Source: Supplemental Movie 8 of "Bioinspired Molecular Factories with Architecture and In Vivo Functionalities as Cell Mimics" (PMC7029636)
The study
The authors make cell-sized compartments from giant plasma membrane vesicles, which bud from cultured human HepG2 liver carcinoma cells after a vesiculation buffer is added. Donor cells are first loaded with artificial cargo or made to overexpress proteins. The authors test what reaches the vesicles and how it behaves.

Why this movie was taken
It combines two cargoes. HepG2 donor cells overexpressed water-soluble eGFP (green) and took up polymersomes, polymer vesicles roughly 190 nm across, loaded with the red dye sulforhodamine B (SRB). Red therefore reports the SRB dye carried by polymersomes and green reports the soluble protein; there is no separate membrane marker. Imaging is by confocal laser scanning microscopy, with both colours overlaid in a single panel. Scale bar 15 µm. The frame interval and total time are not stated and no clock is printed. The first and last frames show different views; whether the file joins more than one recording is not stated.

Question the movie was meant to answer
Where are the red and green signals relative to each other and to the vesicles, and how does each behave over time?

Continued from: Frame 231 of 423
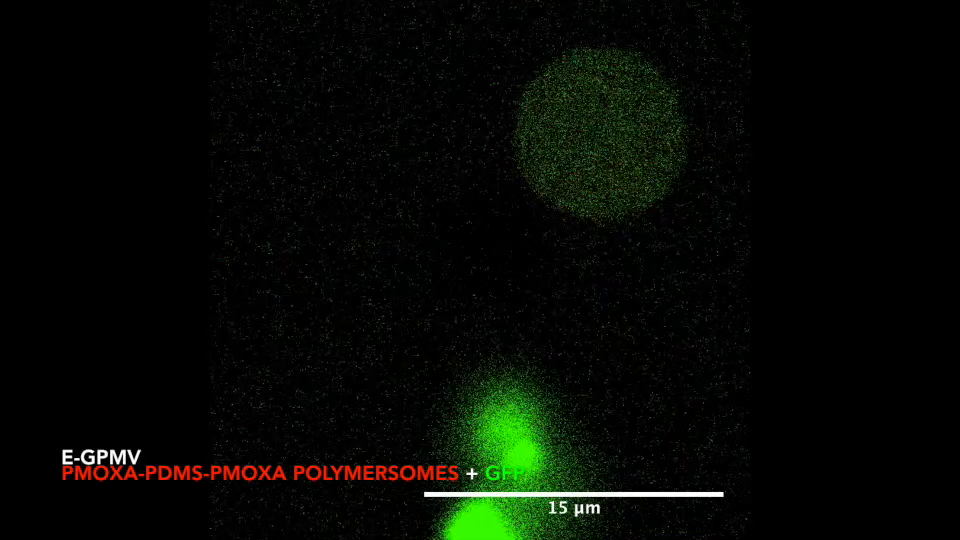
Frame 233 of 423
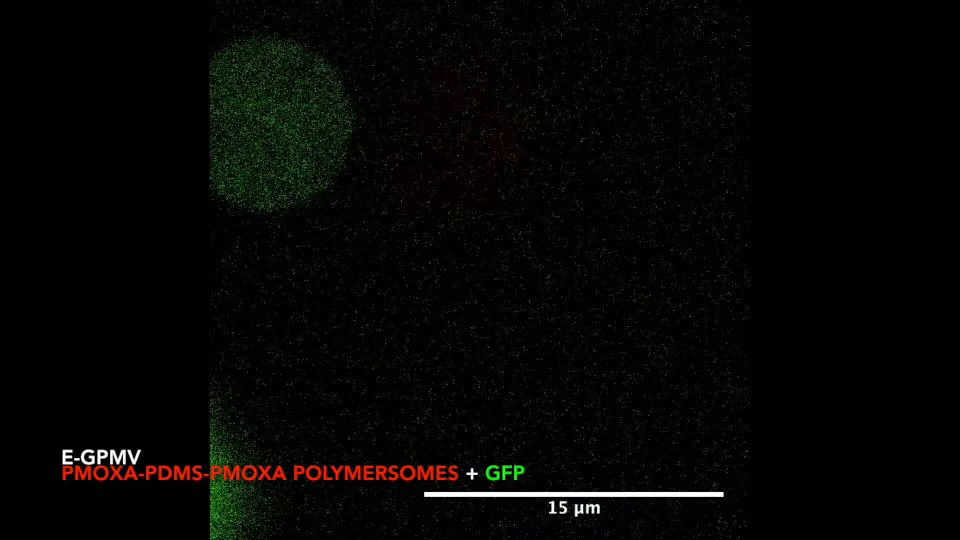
The vesicles are moved as a group and show no response of their own. Between one scan and the next the central vesicle jumps nearly 17 µm, and the flank of the clump's glow arrives at the field edge, where the same displacement would put it. This points to the stage being moved. The vesicle stays round, with even eGFP, so its membrane is apparently undamaged.

The vesicle's eGFP disc now has little SRB-channel signal, while a faint SRB-channel patch of similar size lies between its old and new positions. The patch is probably the same vesicle caught in transit by a separate, earlier scan, although an eGFP-free vesicle is possible. Some SRB may therefore be dissolved in the lumen, released from polymersomes before or after budding. Separate scans do not exclude eGFP crosstalk, because the SRB scan can itself excite eGFP weakly; the far brighter clump shows no matching patch where it might be expected, but its uppermost vesicle is out of focus. Autofluorescence also remains possible.

No distinct SRB spot is visible at the part of the rim still in view.

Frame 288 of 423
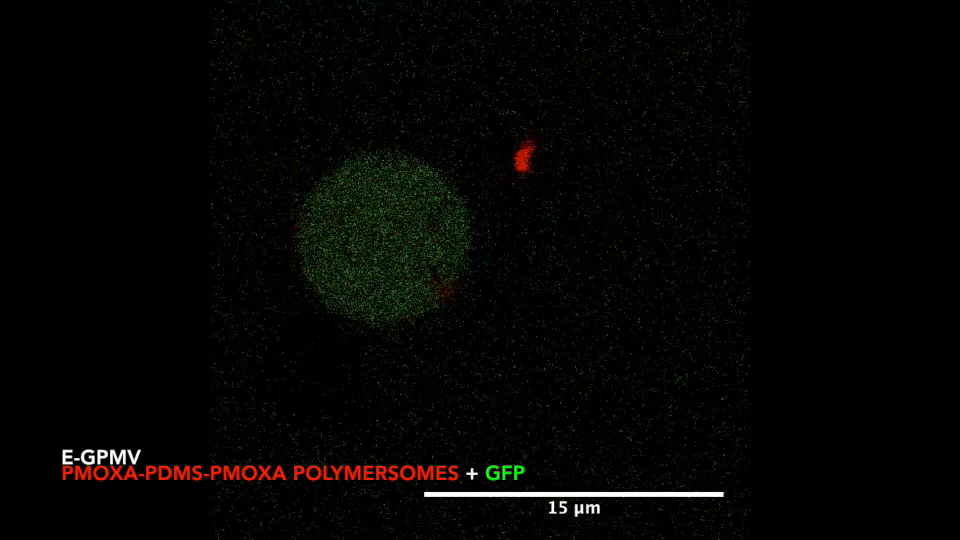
The polymersome cargo is still attached to this vesicle. After further stage moves, one SRB spot returns at the rim and a second joins it on the same side, so their long absence was an excursion from the optical section and not detachment, although their identity is not certain. They stay roughly 70° apart while both turn 5-7° the same way, which fits a vesicle rolling with its cargo, or shared lipid flow. In the next scan the upper spot swings more than 20° while the lower turns only about 10°, so rolling alone is not enough if these are the same bodies. The upper spot then vanishes, and the lower one blurs and turns further.

The lower spot passes from about half a micrometre outside the eGFP edge to just inside it. It lies outside while the vesicle is moving away from it, so channel lag explains this, and the side remains unresolved.

A larger, irregular SRB body appears outside the vesicle, first more than 6 µm from the rim and finally nearly 4 µm away. It is seen in the same scan as both rim spots, so it is separate cargo, probably a cluster, and not a detached rim spot.

The vesicle drifts about 6 µm after the moves and keeps its size. Its eGFP stays even but continues a slow dimming, most likely from bleaching.

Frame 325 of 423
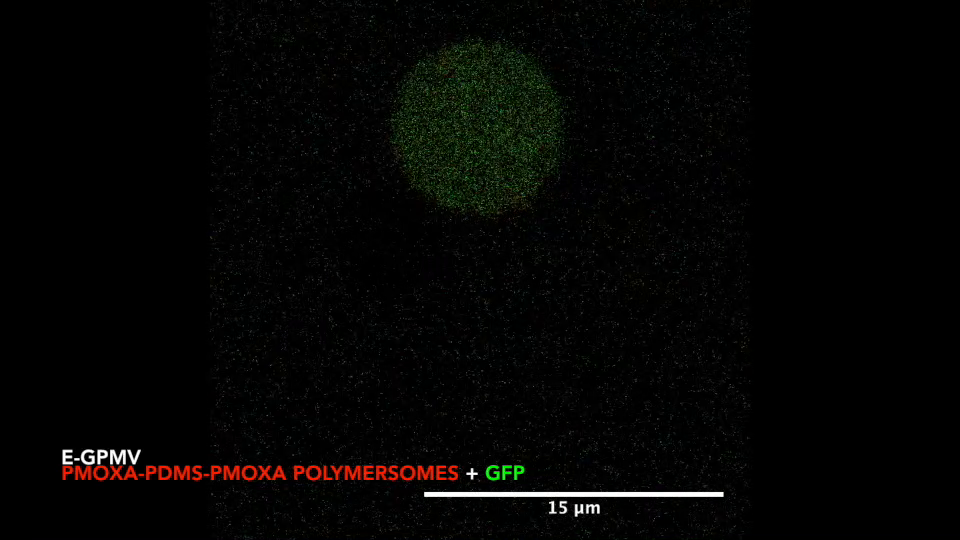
The polymersome cargo stays at the vesicle's rim, but its two bodies do not move as one. Both SRB spots vanish and return together about 130° apart. The upper one then wanders back and forth and swings more than 60° round the rim, while the lower one, when visible, shifts only about 10-15°. They end nearly opposite each other, then both fade. If these are the same two spots, rigid rolling cannot easily explain this, so sideways diffusion, probably of a membrane-tethered body, gains further support.

The irregular outside SRB body is again seen together with both rim spots, and later about 11 µm from the rim, if it is the same particle.

The upper spot lies inside the eGFP edge and the lower outside, the shared offset channel lag would give as the vesicle drifts about 7 µm. The side remains unresolved. Steady size and even eGFP show no sign of rupture.

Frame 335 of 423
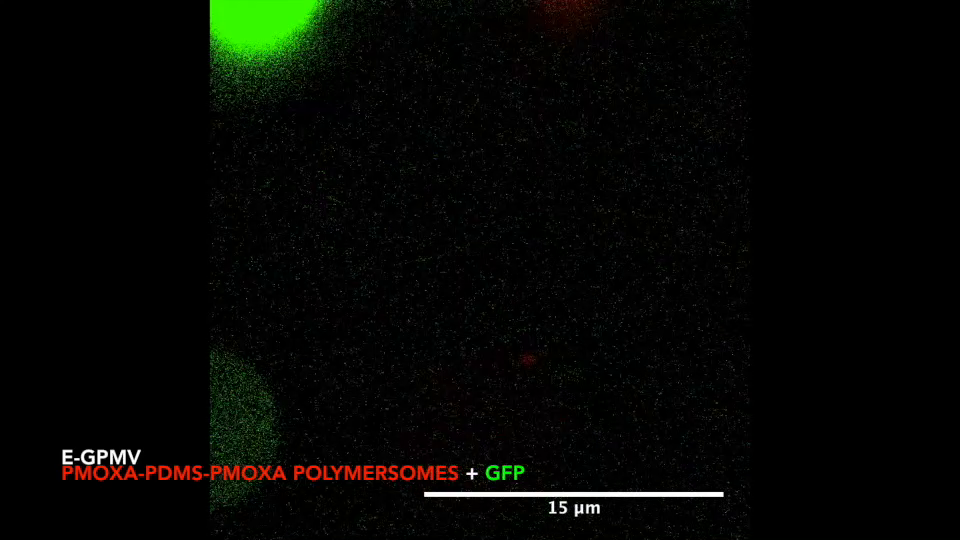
The vesicles are carried passively through a series of large stage moves, and the polymersome cargo appears to stay with its vesicle. In successive scans the dilute vesicle shifts about 8 µm, then about 7 µm as two eGFP-saturated vesicles enter, then jumps about 15 µm sideways in step with one of them. It keeps its size and even eGFP, as far as it remains in view, so the moves do not visibly damage it.

The compact SRB spot now looks isolated, yet it sits almost exactly where the dilute vesicle's rim lay before the last jump. It is therefore most likely rim cargo recorded before the move, with eGFP scanned afterwards, and not a free particle. This lag makes its side of the membrane unreadable.

A larger diffuse SRB-channel patch likewise marks the saturated vesicle's former position. It is clearly brighter than the dilute vesicle's patch, so the diffuse signal is higher in a vesicle with more eGFP. That would fit weak eGFP excitation during the SRB scan, but a larger load of released SRB would look the same.

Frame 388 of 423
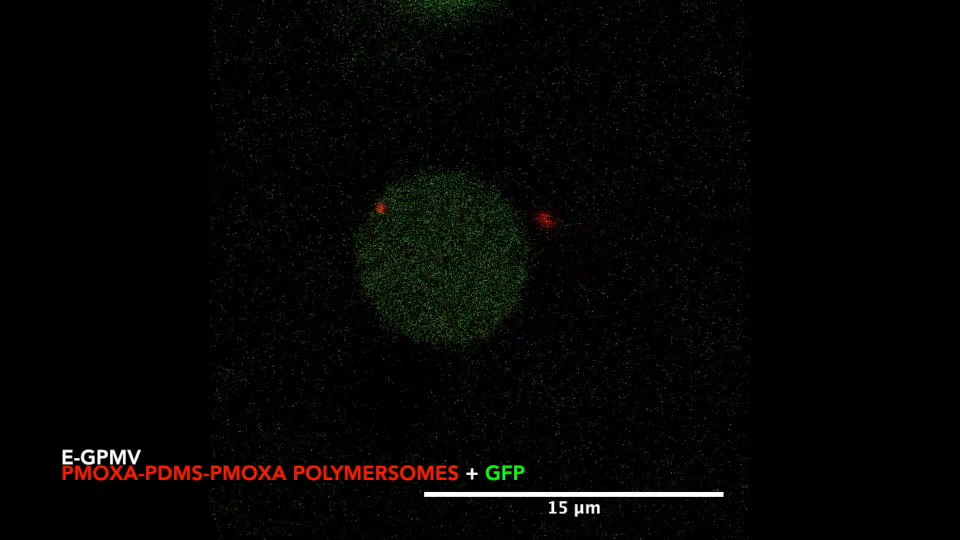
The polymersome cargo is carried along by its vesicle while also moving around the rim. Once the sample had settled after the last stage move, a weak SRB spot reappeared at the vesicle's top, and the isolated spot and diffuse patch were gone, supporting my reading that those were scan-lag images. After another shared shift of nearly 7 µm, the rim spot disappears, then one returns at the top and slides about 50° in one direction, fading for one scan and coming back sharp. Rolling of the vesicle or sideways diffusion in the fluid membrane could each do this; a single spot cannot separate them.

That spot ends roughly 0.4 µm inside the eGFP edge. Part of this is channel lag, and the remainder is within the scatter seen for other sharp spots, so it does not show that the cargo is enclosed. An irregular SRB body about 1 µm beyond the opposite edge is probably separate cargo. The vesicle drifts nearly 8 µm, faster than its eGFP-rich neighbour, and keeps its size and even eGFP.

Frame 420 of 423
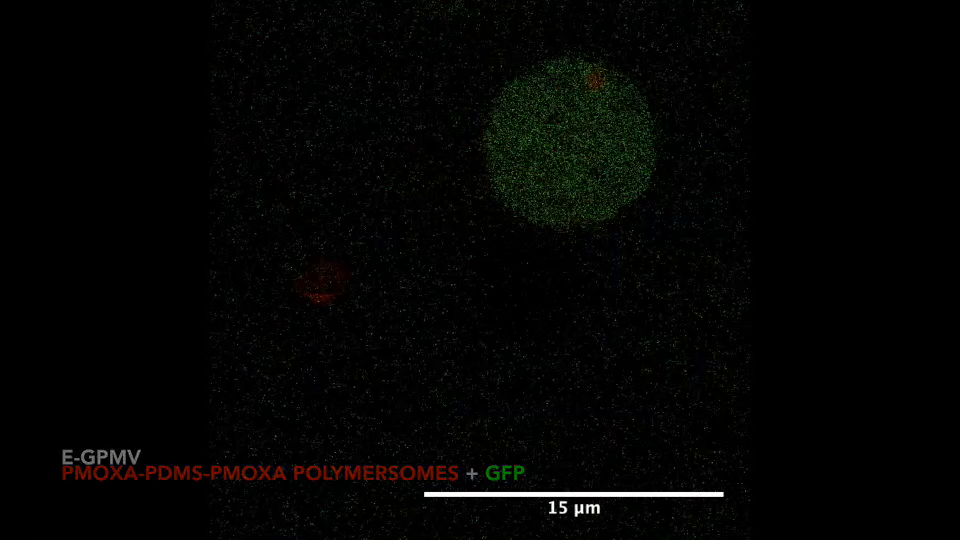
The polymersome cargo travels with its vesicle to the end while moving around the rim. After a back-and-forth of about 20°, the SRB spot swings overall about 70° in one direction as the vesicle drifts nearly 9 µm. Vesicle rolling or sideways diffusion of tethered cargo could do this.

The spot goes from just inside the eGFP edge to about 0.4 µm outside it, then back inside. The inward positions come when the vesicle is moving fast toward that side, as channel lag predicts; the outward ones are less fully explained by it. At the end the spot lies nearly 1 µm inside, but it is dim and broad there; inward lag and passage over the curved membrane, out of focus, fit that better than release into the lumen. The side remains unresolved.

Several bright SRB bodies appear 4-6 µm from the rim, and dim ones more than 2 µm wide farther off, all without visible eGFP. They are probably free clusters or eGFP-free vesicles. The vesicle keeps its size, near 8.6 µm, and even eGFP, with no sign of rupture.

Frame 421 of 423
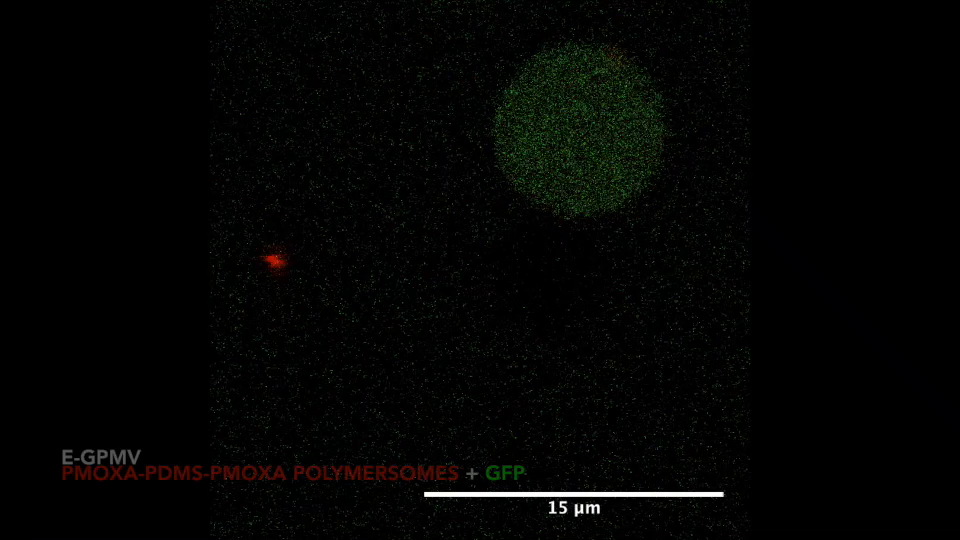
The SRB-loaded cargo outside the vesicle now looks like a compact particle moving freely in the buffer. The dim, broad body from the previous frame is gone, and a bright body about 1.2 µm across lies roughly 2.6 µm away. If they are the same particle, it has come into focus, so I now favour a defocused polymersome cluster over an eGFP-free vesicle for that dim body. It moves partly opposite to the vesicle's sideways drift, so a shared stage move cannot explain its path; independent Brownian motion or local flow could.

The vesicle drifts about 0.8 µm with its size and even eGFP unchanged, so its membrane still appears sealed. Its own SRB spot has faded to a weak patch at the eGFP edge, at nearly the same angle, after lying almost 1 µm inside. This return further weakens release into the lumen and fits membrane-associated cargo leaving the optical section, though a patch this faint cannot show which side it occupies.

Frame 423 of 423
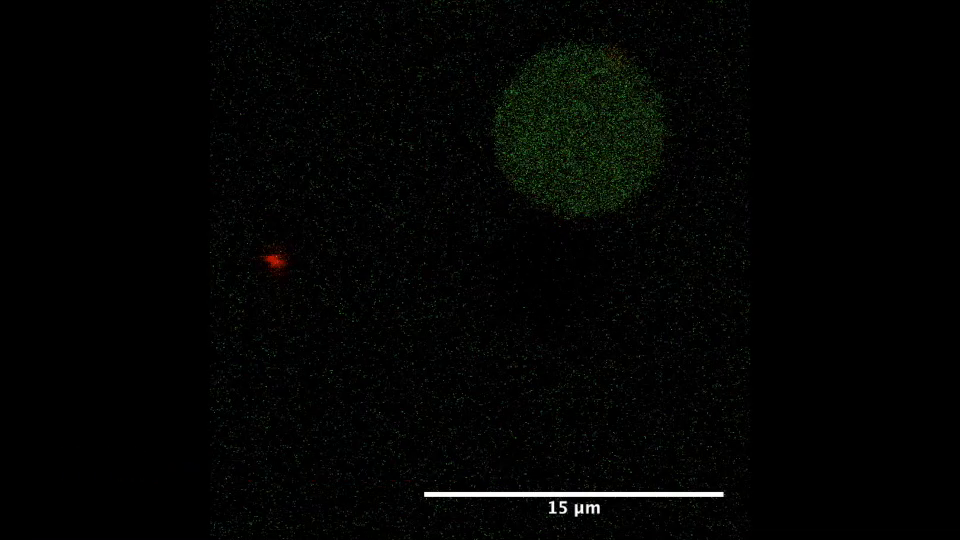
Neither the vesicle nor its cargo visibly changes. The vesicle, its weak rim patch of SRB and the particle outside all stay in place, and the detector noise repeats while the caption fades out. This is one scan held to the end, so the stillness does not show that the outside particle has stuck or that the rim cargo is immobile.

That particle's ragged, sideways-smeared outline suggests it moved while being scanned, so the 1.2 µm I gave may overstate its size; a small polymersome cluster remains the likeliest reading.

Across the movie, soluble eGFP fills the dilute vesicle evenly, as expected for dissolved protein, and the vesicle's size does not change. Its displayed brightness falls by about 40%, fastest at the start and without a sudden drop, and the lumen's diffuse SRB-channel signal fades too. Photobleaching by repeated scanning is likeliest, but a slow leak is not excluded. The SRB cargo keeps returning to the rim at changing positions, probably held near a fluid membrane and moved by diffusion or vesicle rolling. Some SRB cargo lies outside any visible eGFP vesicle. Whether the rim cargo is enclosed or attached outside stays unresolved without a membrane marker or simultaneous channels.

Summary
Giant plasma membrane vesicles seal in donor cytosol as they detach, so soluble eGFP should mix freely while bulky cargo can behave differently. The dilute central vesicle does hold evenly spread eGFP throughout and stays 8.6 µm wide. Its displayed eGFP brightness falls by about 40%, fastest in the first 30 or so frames, without a sudden drop. Bleaching by repeated scanning is the likeliest cause; constant size excludes neither this nor a slow leak, and other work found many such vesicles permeable to 10 kDa dextran (PMC5751824). Its neighbours saturate the detector, probably because their donors expressed more eGFP.

SRB cargo is concentrated in one or two spots at the rim (frame 1). The spots shift along it (frame 19), disappear and return (frames 91, 129, 173), are absent for a long stretch (around frames 203-250), then reappear (frames 254-288). Two swing by different amounts (frames 276-325), and a single spot circles partway round (frames 388-420).

The vesicle drifts passively, moving about 12 µm past a fixed clump in frames 109-231, which fits gentle flow plus random jostling. The stage moves repeatedly (frames 96-104, 233-241, 325-350). The oval outline at frame 96 is scan distortion. Separate SRB particles appear at intervals, including at frame 423. Each scan is held for four or five frames and no real time scale is available.

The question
The movie answers this partly. It clearly shows eGFP filling the lumen evenly in all views of the dilute vesicle (frames 1, 219, 325, 423), though it dims. It also shows SRB cargo as discrete spots associated with the rim, mobile and only intermittently in focus (frames 1, 19, 91, 173, 254-325, 388-420). Some SRB lies away from visible eGFP (frames 91, 151, 271-310, 388-423).

It does not show whether rim cargo is enclosed. Spots fall on both sides of the eGFP edge mainly because SRB is recorded before eGFP while the vesicle moves (frames 96, 233, 335). Allowing for that lag, sharp spots centre on the edge to about 0.1 µm on average, with a scatter of 0.2 µm. This places them at the membrane but cannot tell inside from outside for a 190 nm carrier. In a companion recording from the same study, with a membrane-bound GFP marker, the spots on a nearly still vesicle also lie on the membrane within about 0.1 µm. Individual spot identity and speed remain uncertain.

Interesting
1. Rim spots persist yet move unequally (frames 276-325). Polymersomes, or endosomes carrying them, may be tethered to fluid membrane. I am fairly confident of the association, moderately of independent movement. Fast, simultaneous two-channel volume imaging with a membrane dye would separate diffusion from rolling; a membrane-impermeant SRB quencher, which should not cross the polymersome wall either, would not settle sidedness, so an antibody against surface-tagged polymersomes is better.

2. A faint diffuse SRB-channel signal fills the lumen (frames 1, 96, 233) and fades through the movie. It could be dye released from polymersomes, eGFP crosstalk or autofluorescence. In the companion recording with GFP confined mainly to the membrane, a vesicle's lumen still carries SRB-channel signal several times the outside background, so crosstalk from soluble GFP is unlikely to be the only source there. Confidence in release is still low. Vesicles with eGFP alone or SRB polymersomes alone, spectral imaging and fluorescence correlation spectroscopy would distinguish these.

3. Neighbouring vesicles differ greatly in eGFP (frame 1). This could reflect donor expression, or leakage during or after budding. The difference is certain; its cause is not. Tracking budding from individual donors with calibrated eGFP intensity, plus a second soluble marker of different size, would test it, and photobleaching one vesicle at a time would separate bleaching from slow loss.

